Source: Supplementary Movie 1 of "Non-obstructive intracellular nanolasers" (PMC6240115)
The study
The authors make very small semiconductor disk lasers ("nanodisks", GaInP/AlGaInP quantum wells, sub-micrometre to about 0.75 µm across), detach them into culture dishes, add several cell types, and test how cells and disks behave together and whether the disks can serve as optical tags.

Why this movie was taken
It is a live time-lapse of primary human macrophages, derived from the blood of healthy donors, incubated with nanodisks. Imaging is differential interference contrast (DIC), a single greyscale panel; there is no fluorescent marker, and grey levels reflect optical relief, not a label. The small dark object near the centre of the field at the start is an individual nanodisk; the other small particles are not identified by the paper. The printed clock is HH:MM, running from 00:00 to 04:30 over 136 frames (about 2 min per frame if evenly spaced). Scale bar 25 µm.

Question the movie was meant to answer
How do macrophages move and behave in a dish containing a nanodisk, and what happens to the nanodisk over the recording?

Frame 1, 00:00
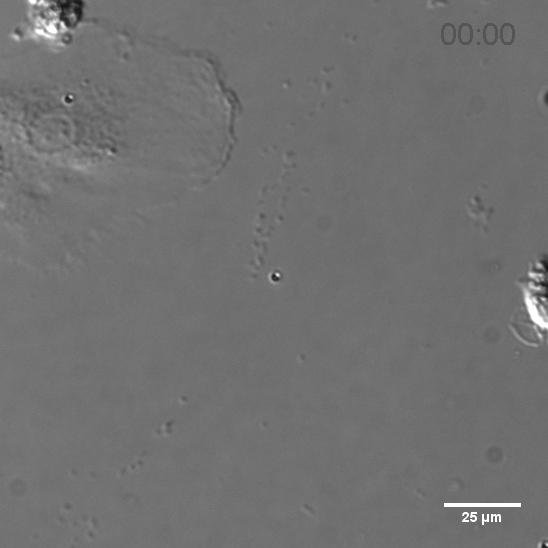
The system is a primary human macrophage culture with a semiconductor nanodisk lying free on the dish. Macrophages are motile phagocytes: in other work, branched actin polymerisation pushes a thin lamella forward, adhesions give it grip, and actomyosin contraction brings up the cell body. When the membrane touches a particle, surface receptors, often recognising adsorbed serum proteins, can trigger an actin cup that engulfs it into a phagosome, which is then carried inward. A disk under 1 µm across is within reach of this machinery. The experiment asks whether a cell finds the disk, and whether it then ingests, carries or ignores it.

At the start, one macrophage is well spread and polarised. Its round nucleus sits in granular, organelle-rich cytoplasm, while a smooth lamella extends roughly 50 µm ahead to a thickened margin, probably a ruffling front. The nanodisk lies on bare substrate some 35 µm beyond that margin, so no contact has begun. A similar particle overlies the cell near its nucleus; it could be a disk already taken up, but DIC alone cannot say whether it is inside. Taller, compact cells at the borders are much less spread. Dotted tracks on the substrate may be membrane residue from earlier migration, though debris is equally possible.

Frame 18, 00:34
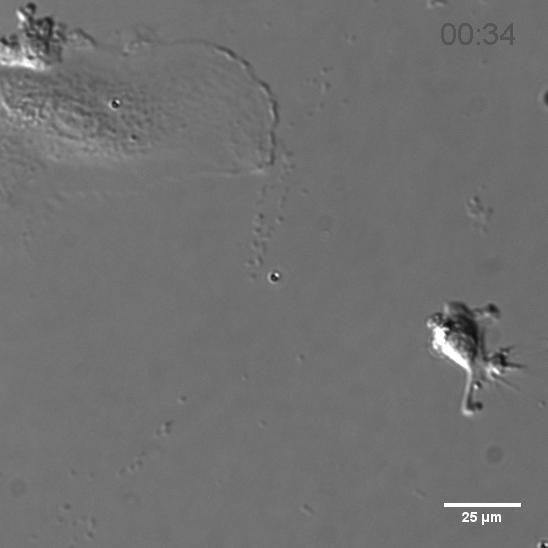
Both kinds of cell are migrating, but in different ways, and neither has reached the nanodisk. The spread macrophage glides: its ruffling front advances about 12 µm, roughly 0.35 µm/min, and the nucleus follows by about 8 µm. Its lamella narrows on the flank nearest the disk, leaving a straight, taut edge, probably because actin assembly is concentrating at the front while actomyosin contracts the side.

The particle over this cell travels about 15 µm the same way while the free disk stays put, so it is bound to or inside the cell. It outpaces the nucleus, perhaps through organelle transport or cytoplasmic flow; surface carriage remains possible.

The compact cell near the opposite border, probably a less adherent macrophage, is faster and more erratic. It throws out thin veils and knobs, elongates toward the disk, then gathers its body, leaving a stalk and spiky processes that look like retraction fibres. It is still about 50 µm from the disk, so nothing yet shows that it senses it.

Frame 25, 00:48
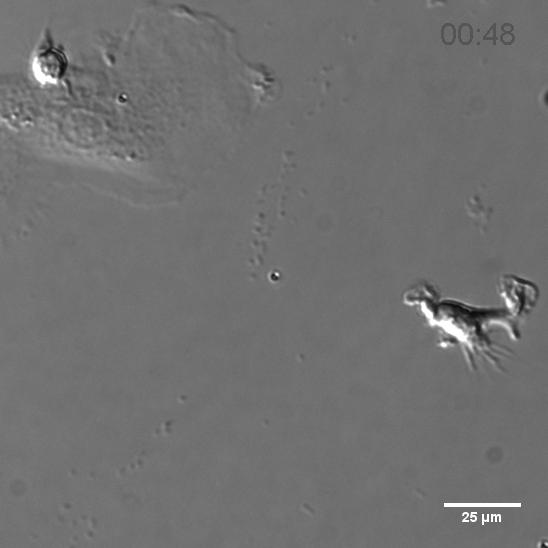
The spread macrophage is repolarising: its single front gives way to competing protrusions. By about 00:40 the forward edge has stalled and lost its ruffled rim. Lamellae then push out on both flanks by roughly 10 to 12 µm, one of them bulging through the formerly taut side, so that contractile edge was reversible. Meanwhile the old front's disk-side corner withdraws, leaving the cell no nearer the disk. Actin assembly has probably shifted to new sites, though why is not shown. The nucleus shifts only about 4 µm. The particle over the cell falls back about 4 µm by 00:42 and then runs forward again, for a net gain of only about 3 µm, so its earlier lead was not steady forward transport.

The compact macrophage near the disk reels in its stalk within about 4 min, becomes multipolar, then stretches between two opposed ruffling lobes. Its body hardly travels, as expected if the ends pull against each other. The nearer lobe remains about 40 µm from the unmoved disk.

Beside the spread cell's nucleus, another compact cell rounds up, probably by cortical contraction.

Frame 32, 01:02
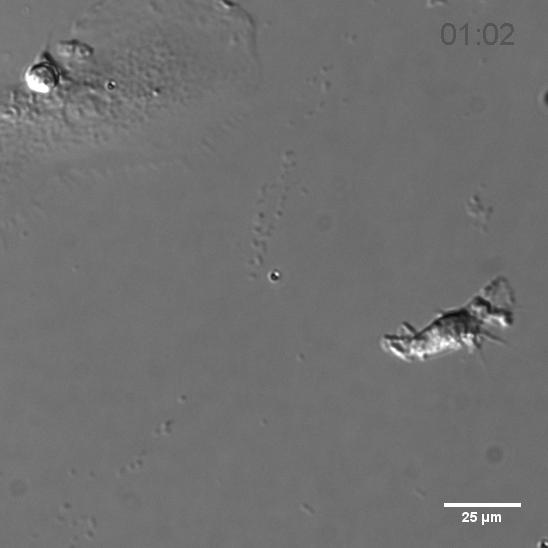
Both macrophages keep remodelling without closing on the nanodisk. In the spread cell, the competing protrusions resolve toward the side away from the disk. By 00:50 its notched front has filled into one smooth, ruffled arc, but this stalls and then withdraws about 5 µm. The disk-side flank lamella retracts roughly 10 µm, leaving a row of fine dots and striations. These are probably retraction fibres or adhesion remnants, which makes a cellular origin for the older dotted tracks more likely. The nucleus shifts about 7 µm away from the disk.

The particle over this cell drifts rearward about 5 µm, while a smaller granule runs forward about 8 µm in 6 min. Opposite motions favour separate transport over bulk flow, if both are intracellular.

The compact macrophage stretches to nearly 50 µm at 00:52, gathers itself by 01:00, then re-extends along a tilted axis. Its new front still lies about 40 µm from the unmoved disk, so this looks like repeated protrusion and contraction rather than chemotaxis.

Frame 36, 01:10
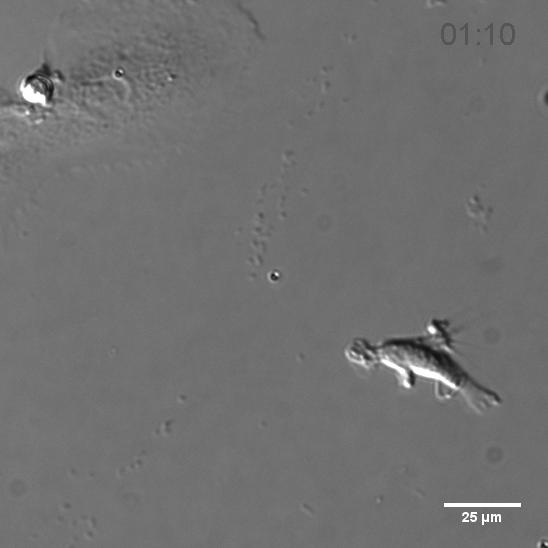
The compact macrophage breaks its two-ended tug-of-war by building a third arm and giving up an old one. At 01:04 a stub appears on its underside; by 01:06 this is an arm roughly 15 µm long, and it then fans into a ruffling lobe. Meanwhile the arm farthest from the disk collapses to a knobbed stalk and shortens, trailing probable retraction fibres. With that anchor yielding, the body shifts about 12 µm, presumably pulled by actomyosin toward its newer adhesions. A veil looping from the disk-side end shrinks to a stub within 2 min, so many protrusions apparently fail to gain grip. The nearest knob is now about 33 µm from the unmoved disk, but most body displacement is sideways, so this still does not indicate chemotaxis.

In the spread macrophage, the ruffled rim re-forms by 01:06 and then thins, with little net advance. The nucleus, particle and small granule all move forward roughly 5 to 9 µm, suggesting that the cell body is catching up with its front. The rounded neighbour withdraws its side lobe.

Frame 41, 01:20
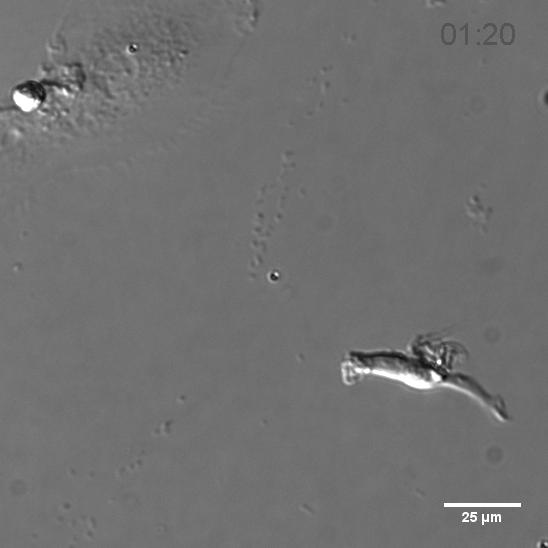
The compact macrophage is shifting from a many-armed shape to a two-ended one. The old knobbed arm is reeled in to the body by about 01:16, leaving spikes, and the short underside protrusions vanish or flicker. The arm built at 01:06 narrows into a stretched stalk about 25 µm long as the body slides roughly 8 µm the other way, into the disk-side end. Its former pulling site now looks more like a tethered tail, so traction has probably reversed. The disk-side lobe folds, forks, then reaches to about 28 µm from the unmoved disk at 01:16, but falls back to about 35 µm by 01:20. Veils ruffling over the flank apparently gain no grip.

In the spread macrophage, particle and granule move in parallel, about 9 µm away from the disk, unlike their earlier opposite drift. The moving cell body is probably carrying both, while its disk-side flank recedes behind fine striations. The rounded neighbour, still ball-like, extends and withdraws an arm, then pushes out a broad ruffling lobe.

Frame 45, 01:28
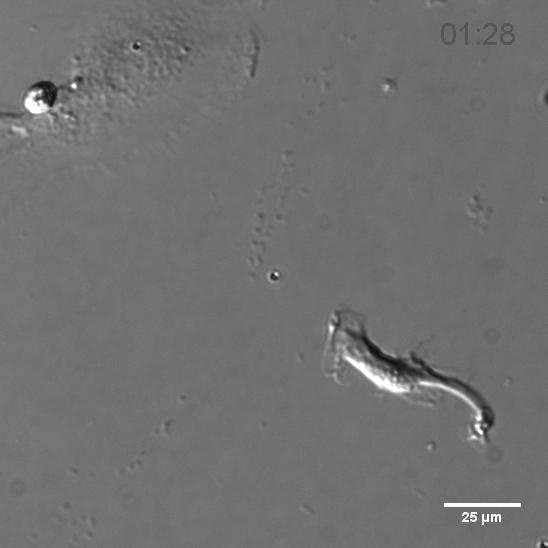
The compact macrophage now has a broad leading front facing roughly toward the disk, after a failed attempt. Its disk-side lobe reaches about 29 µm from the disk at 01:22, then folds back by 01:24 as looping veils sprout from the underside. By 01:26 these have become a wide fan, probably a burst of branched actin assembly. By 01:28 the fan has been drawn in, leaving fine spikes, while a ruffled front extends to about 23 µm from the unmoved disk, its closest approach so far. Given the earlier reversals, this could still be chance.

The far end is not just the tethered tail I described: it ruffles, and between 01:24 and 01:26 opens a thin sheet that is then lost. It can evidently still protrude, and probably anchors the cell against its new front.

The spread macrophage regains a thick ruffled rim by 01:28, but its particle moves only about 1 µm, so its cell body has largely paused. The rounded neighbour withdraws its lobe, briefly re-forms it, and shifts about 4 µm along that side.

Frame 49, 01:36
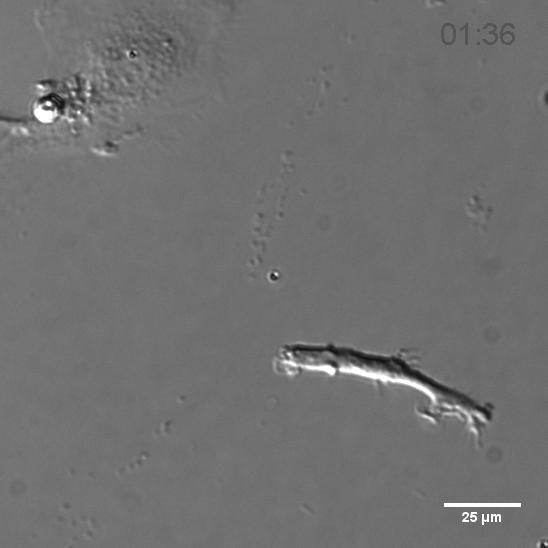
The compact macrophage turns its front past the nanodisk instead of toward it, which weakens any case for attraction. By 01:32 it throws a thin veil out sideways. Thicker cytoplasm fills this path by 01:36, carrying the front about 18 µm yet leaving it still about 23 µm from the unmoved disk. This looks like protrusion that gained grip, followed by inflow of the cell body. The far end keeps ruffling but hardly moves, so the cell becomes a nearly straight, roughly 70 µm rod and its curved stalk straightens, probably under tension between two anchored ends. Veils along that stalk come and go, suggesting poor adhesion.

The spread macrophage is repolarising again. Its rim advances about 6 µm by 01:32, then fades and withdraws at least 10 µm by 01:36, while ruffles appear on flanks nearer its rear. The particle and granule fall back about 3 and 6 µm, as if the interior recoils with the failing front. The rounded neighbour shifts about 4 µm and remains ball-like.

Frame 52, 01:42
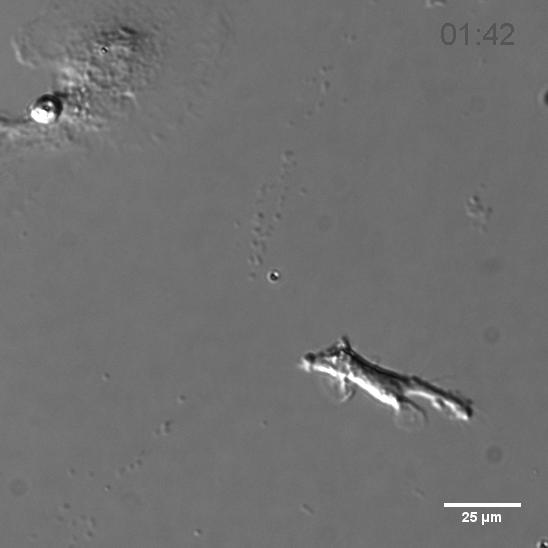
The compact macrophage's stretched shape gives way, as its two anchored ends both lose ground. It first stays about 75 µm long, with a ruffling lobe at its leading end and a forked side branch that grows into an arm by 01:40. At that time the leading end splits, and one knob reaches about 21 µm from the unmoved disk, slightly the closest yet. Within the next 2 min the cell shortens to about 57 µm: the leading end recoils roughly 11 µm, the far end about 6 µm, and the arm disappears. Actomyosin contraction after adhesions yield would explain so abrupt a recoil. Rounded veils now sprout from the flank facing away from the disk, and the gap to the disk widens to about 29 µm.

The spread macrophage's repolarisation becomes clearer. Ruffles on the flank opposite the disk smooth into a rounded lamella, while those on its disk-side flank fade. The particle shifts about 9 µm toward this new lamella, mostly by 01:38, and the granular cytoplasm moves with it, so the cell interior is probably carrying the particle.

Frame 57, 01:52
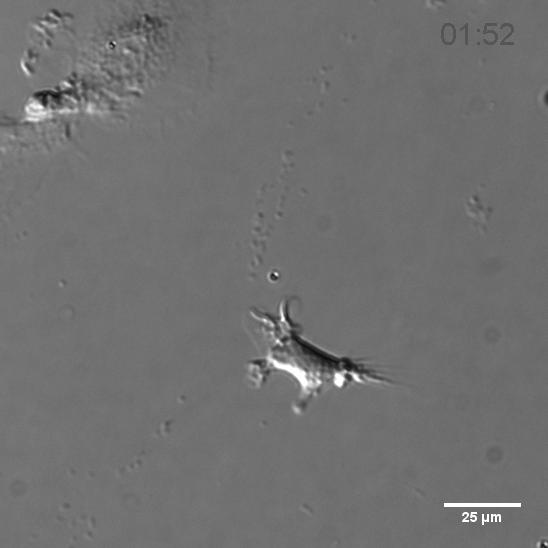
The compact macrophage stops pulling against itself and begins its first sustained directional migration. Its far end yields steadily, withdrawing nearly 40 µm in 10 min and trailing long, straight, probable retraction fibres, while its front advances about 18 µm. Rear release outpaces protrusion, so the rod shortens into a wedge and the body shifts about 25 µm, as expected if actomyosin contracts behind a front that now holds. Rounded veils still come and go on both flanks, but by 01:50 the front broadens, and by 01:52 it splays into several arms. The nearest curls to within about 9 µm of the unmoved disk without visible contact. Other arms point elsewhere and the body travels mainly sideways, so chance encounter remains as plausible as attraction.

The spread macrophage briefly rebuilds its old ruffled front from 01:46 to 01:50, then loses it as thick ruffles erupt on the flank away from the disk; its polarity is still unsettled. The rounded neighbour loses its ball shape and flattens, probably re-spreading.

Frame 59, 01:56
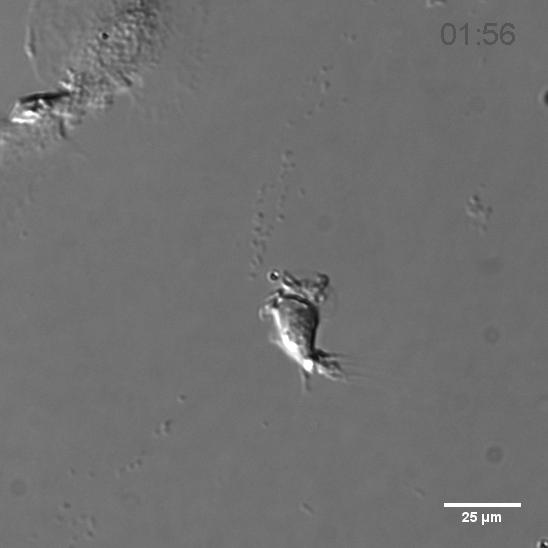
The compact macrophage turns its whole axis toward the nanodisk and brings its front right up to it. By 01:54 it has drawn in most of its splayed arms and gathered its cytoplasm under a folded dorsal ruffle, while faint veils, probably lifted off the substrate, appear on the disk-facing flank. Within the next 2 min that flank becomes a broad, knobbed front, and the body swings into line behind it as a wedge. One lobe ends about 2 µm or less from the disk; touching is possible but not resolved. The disk is unmoved and no cup is visible. The rear slides in about 10 µm, leaving fibres along the old direction, so polarity has probably been rebuilt rather than the cell simply steered. This strengthens the case for attraction, but one turn after many reversals could still be chance.

In the spread macrophage, the thick flank ruffles flatten into a smooth, thin lamella, and the particle shifts about 4 µm toward it. The neighbour elongates and flattens further.

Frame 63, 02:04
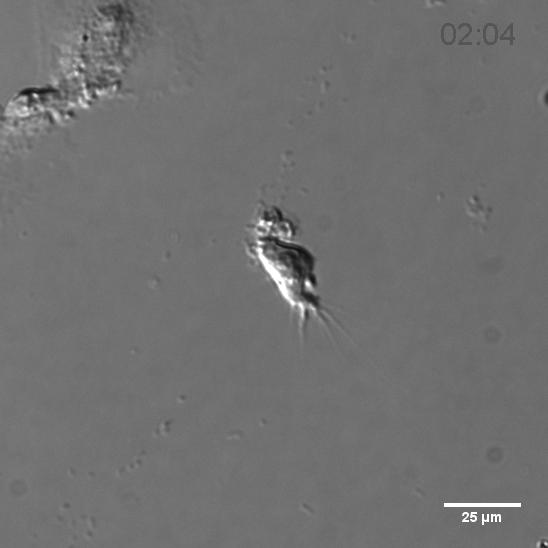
The compact macrophage makes contact with the nanodisk and has probably captured it. At 01:58 it withdraws much of its broad front, but a short arm reaches the disk, which has not moved. By 02:00 the arm is drawn in and the disk is no longer visible. The cell covers that spot, so the disk could be engulfed, stuck to the surface or trapped underneath; no phagocytic cup is resolved. Rapid capture followed by actomyosin-driven withdrawal would fit.

Contact does not halt migration. At 02:00 a large veil springs from the opposite corner, then is lost. By 02:02 the front spreads along the dotted track, and by 02:04 the body has moved about 20 µm since 01:56, drawing out rear fibres. Dots along the near part of the track vanish, some from substrate left uncovered, so the cell is probably gathering loose residue as well.

In the spread macrophage, granular cytoplasm and the particle shift about 6 µm farther from the disk site, toward its new lamella, as the interior follows its changed polarity.

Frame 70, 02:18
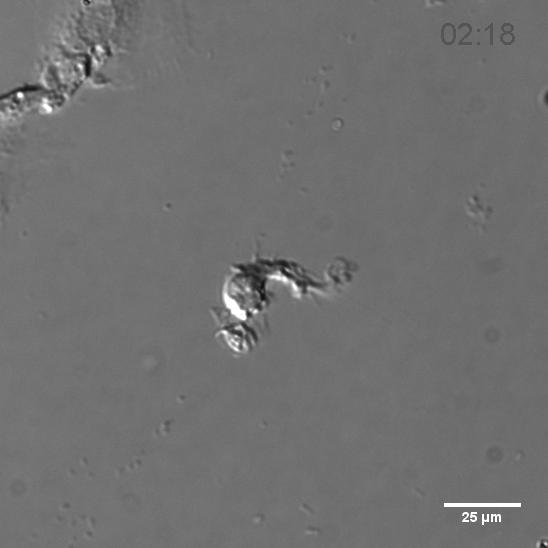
The compact macrophage reverses polarity, abandoning the front it had sent along the dotted track. At 02:06 a thin, looped veil springs from its flank, and by 02:08 ruffles surround the body while the rear fibres shorten. By 02:12 the former rear is protruding as a ruffling arm, and from 02:14 the old front withdraws, nearly 20 µm in all. By 02:18 the rounded body has shifted about 15 µm, with a ruffling lobe ahead and an arm roughly 30 µm long to the side. Actin assembly has probably moved to new sites as contraction collapsed the old front.

The nanodisk probably reappears within the cell's outline. A compact dark granule shows at 02:10, and by 02:14 it has the free disk's size and relief, a dark body with one bright side. It lies only 3 to 6 µm from the pickup site, so a disk trapped under the cell still has to be excluded. A particle that drifts past and settles about 20 µm away by 02:08 has far weaker relief, so it is probably not a dropped disk. The lost track dots all lie where this cell swept, while those beyond its reach remain, which favours gathering over drift.

The spread macrophage's particle moves about 12 µm farther away, continuing its earlier direction.

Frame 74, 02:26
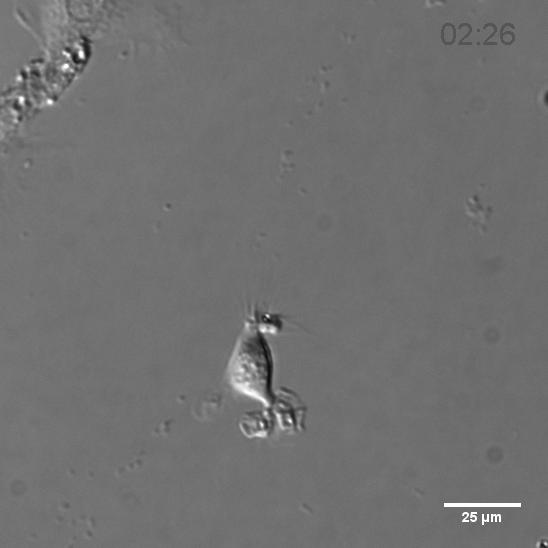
The compact macrophage commits to the reversal, turning its former rear into a working front and carrying the nanodisk away in its new tail. Its body travels about 24 µm in 8 min, roughly 3 µm/min, the fast crawling expected when rear adhesions release as the front grips. The ruffling lobe collapses at 02:20, then pushes out about 12 µm by 02:22. Thin veils open on one flank and then the other, and by 02:26 the front has forked into two ruffling lobes beyond a narrow neck.

The side arm shortens from about 30 to 9 µm, becoming a tail stub with parallel, probable retraction fibres; actomyosin is probably reeling it in. The dark, bright-sided granule rides in this arm from 02:20 and travels about 14 µm with it. The disk's original site is uncovered and bare from 02:24, so the disk was not left trapped on the dish. Matching size and relief, and a position beside the pickup site when first seen, make this granule very probably the disk. DIC still cannot tell a disk in a phagosome from one held on the surface.

The spread macrophage's particle leaves view, while its neighbours form an elongated, granular mass with unresolved boundaries.

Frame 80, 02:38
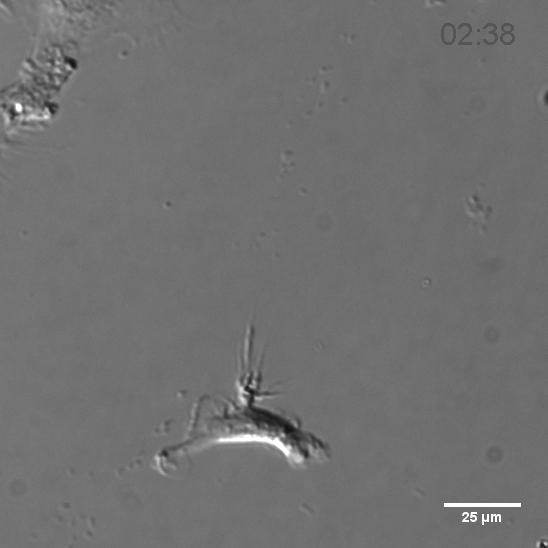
The compact macrophage stops running in one direction and goes back to a two-ended stretch, although its body still shifts about 18 µm. The forked front splits apart: one lobe becomes a long side arm by 02:30, then largely holds its position. From 02:32 to 02:36 a second arm extends about 15 µm the other way. A third arm on the flank collapses to spikes by 02:36, probably having failed to gain grip. The cell now spans about 53 µm, and the smooth concave edge between its ends suggests contractile actin under tension between two adhesions.

The tail advances with the body, drawing out fibres roughly 22 µm long. Their far tips lie near where the tail stood at 02:26, supporting anchored retraction fibres over new protrusions. The probable nanodisk stays in the tail knot and is carried forward with it by more than 15 µm. It is clear at 02:32 and 02:34, then partly masked by overlapping fibres. The cell therefore changes its polarity without losing its hold on the disk.

The neighbouring granular mass draws in its tip about 6 µm and develops a waist, perhaps marking two cells.

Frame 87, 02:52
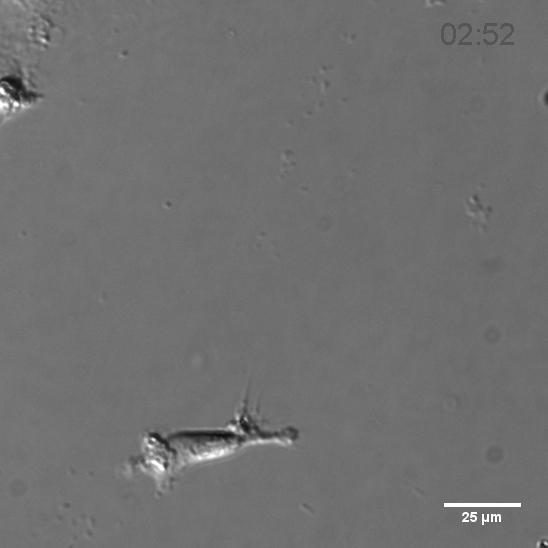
The compact macrophage's tug-of-war breaks in favour of the end nearest the dotted track, restoring a front and a tail. Until 02:44 both ends ruffle and the concave edge holds, while veils around the tail knot rise and collapse within minutes, so extra protrusion alone does not move the cell. By 02:48 the edge straightens. The losing end then narrows to a knobbed stalk and withdraws roughly 10 µm, while the body slides about 15 µm the other way. Adhesion failure there, followed by actomyosin contraction, would explain this. The front swings a lobe sideways at 02:50, then ruffles broadly; residue it covers is gone by 02:52, consistent with gathering.

The tail knot is drawn in about 10 µm. Its fibre tips move too, so those anchors have probably let go. The probable nanodisk travels with the knot, showing its dark body and bright side clearly at 02:42 and again at 02:50 to 02:52. It stays at the rear rather than moving toward the cell centre, so whatever holds it is keeping pace with the tail.

The neighbouring mass contracts into one compact, pointed body, weakening my two-cell reading, though part is out of view.

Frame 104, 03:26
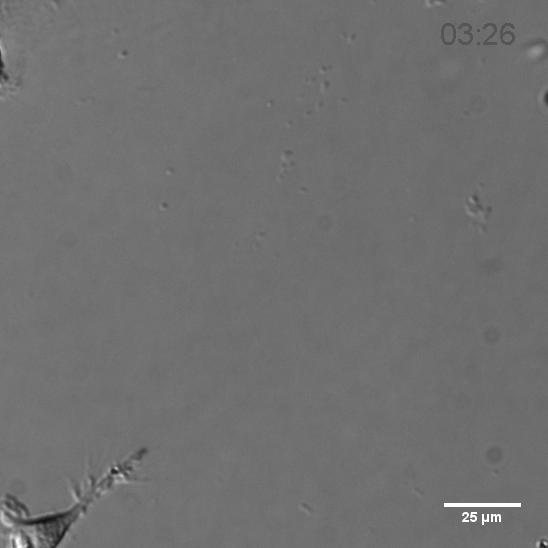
The compact macrophage turns its restored front into a sustained run out of view, with the probable nanodisk in tow, but its tail stops keeping pace. By 02:58 the losing stalk has been reeled in and the body has rounded. A large looped veil opens ahead at 03:04, and by 03:08 the front is a broad ruffling fan. The body then swings aside, covering about 43 µm by 03:14, roughly 2 µm/min. The dotted residue it crosses is gone from substrate uncovered by 03:26, again consistent with gathering.

The tail knot follows by about 40 µm until 03:14, then catches. After that its tip barely moves while the body pulls away, drawing it into a spiky process nearly 30 µm long, so adhesion there probably outlasts actomyosin pull. The disk-like granule is hidden in the knot around 03:08 to 03:12, then shows clearly within the drawn-out tail from 03:16 and stays almost fixed from 03:20 to 03:26. It keeps the free disk's strong relief, so a membrane knot is now an unlikely explanation.

The neighbouring mass briefly spreads a granular sheet around 03:14, then withdraws almost out of view.

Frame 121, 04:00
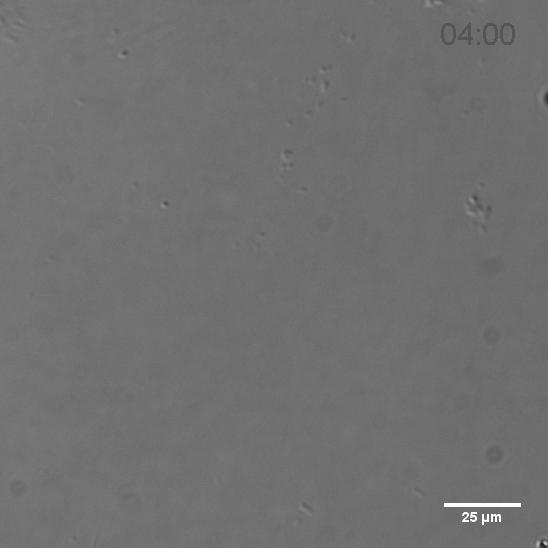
The compact macrophage finally frees its tail and leaves the field with the probable nanodisk, so the specific adhesion that was holding it gives way. Until 03:48 the tip stays anchored and slightly swollen while the body moves out of view, stretching the tail. The tail then recoils about 24 µm by 03:54, roughly 4 µm/min, and is gone by 04:00, leaving faint straight striations that are probably retraction fibres. A long hold followed by fast withdrawal fits stored tension and actomyosin contraction acting once the anchor fails.

The disk-like granule slides about 7 µm toward the body while the tip is held, then leaves with the recoiling tail. As the tail thins it stands almost alone, with the same size and relief as the disk had on the dish. It is last seen at 03:54, about 104 µm from where the disk was picked up. It is attached to or inside the cell; stretching could explain its slide as well as inward transport.

The neighbour spreads a thin, ruffle-edged sheet by 03:38, then withdraws it by 03:44, leaving faint striations. Lasting dots on substrate that no cell crosses stay put, so drift alone does not clear the adherent residue.

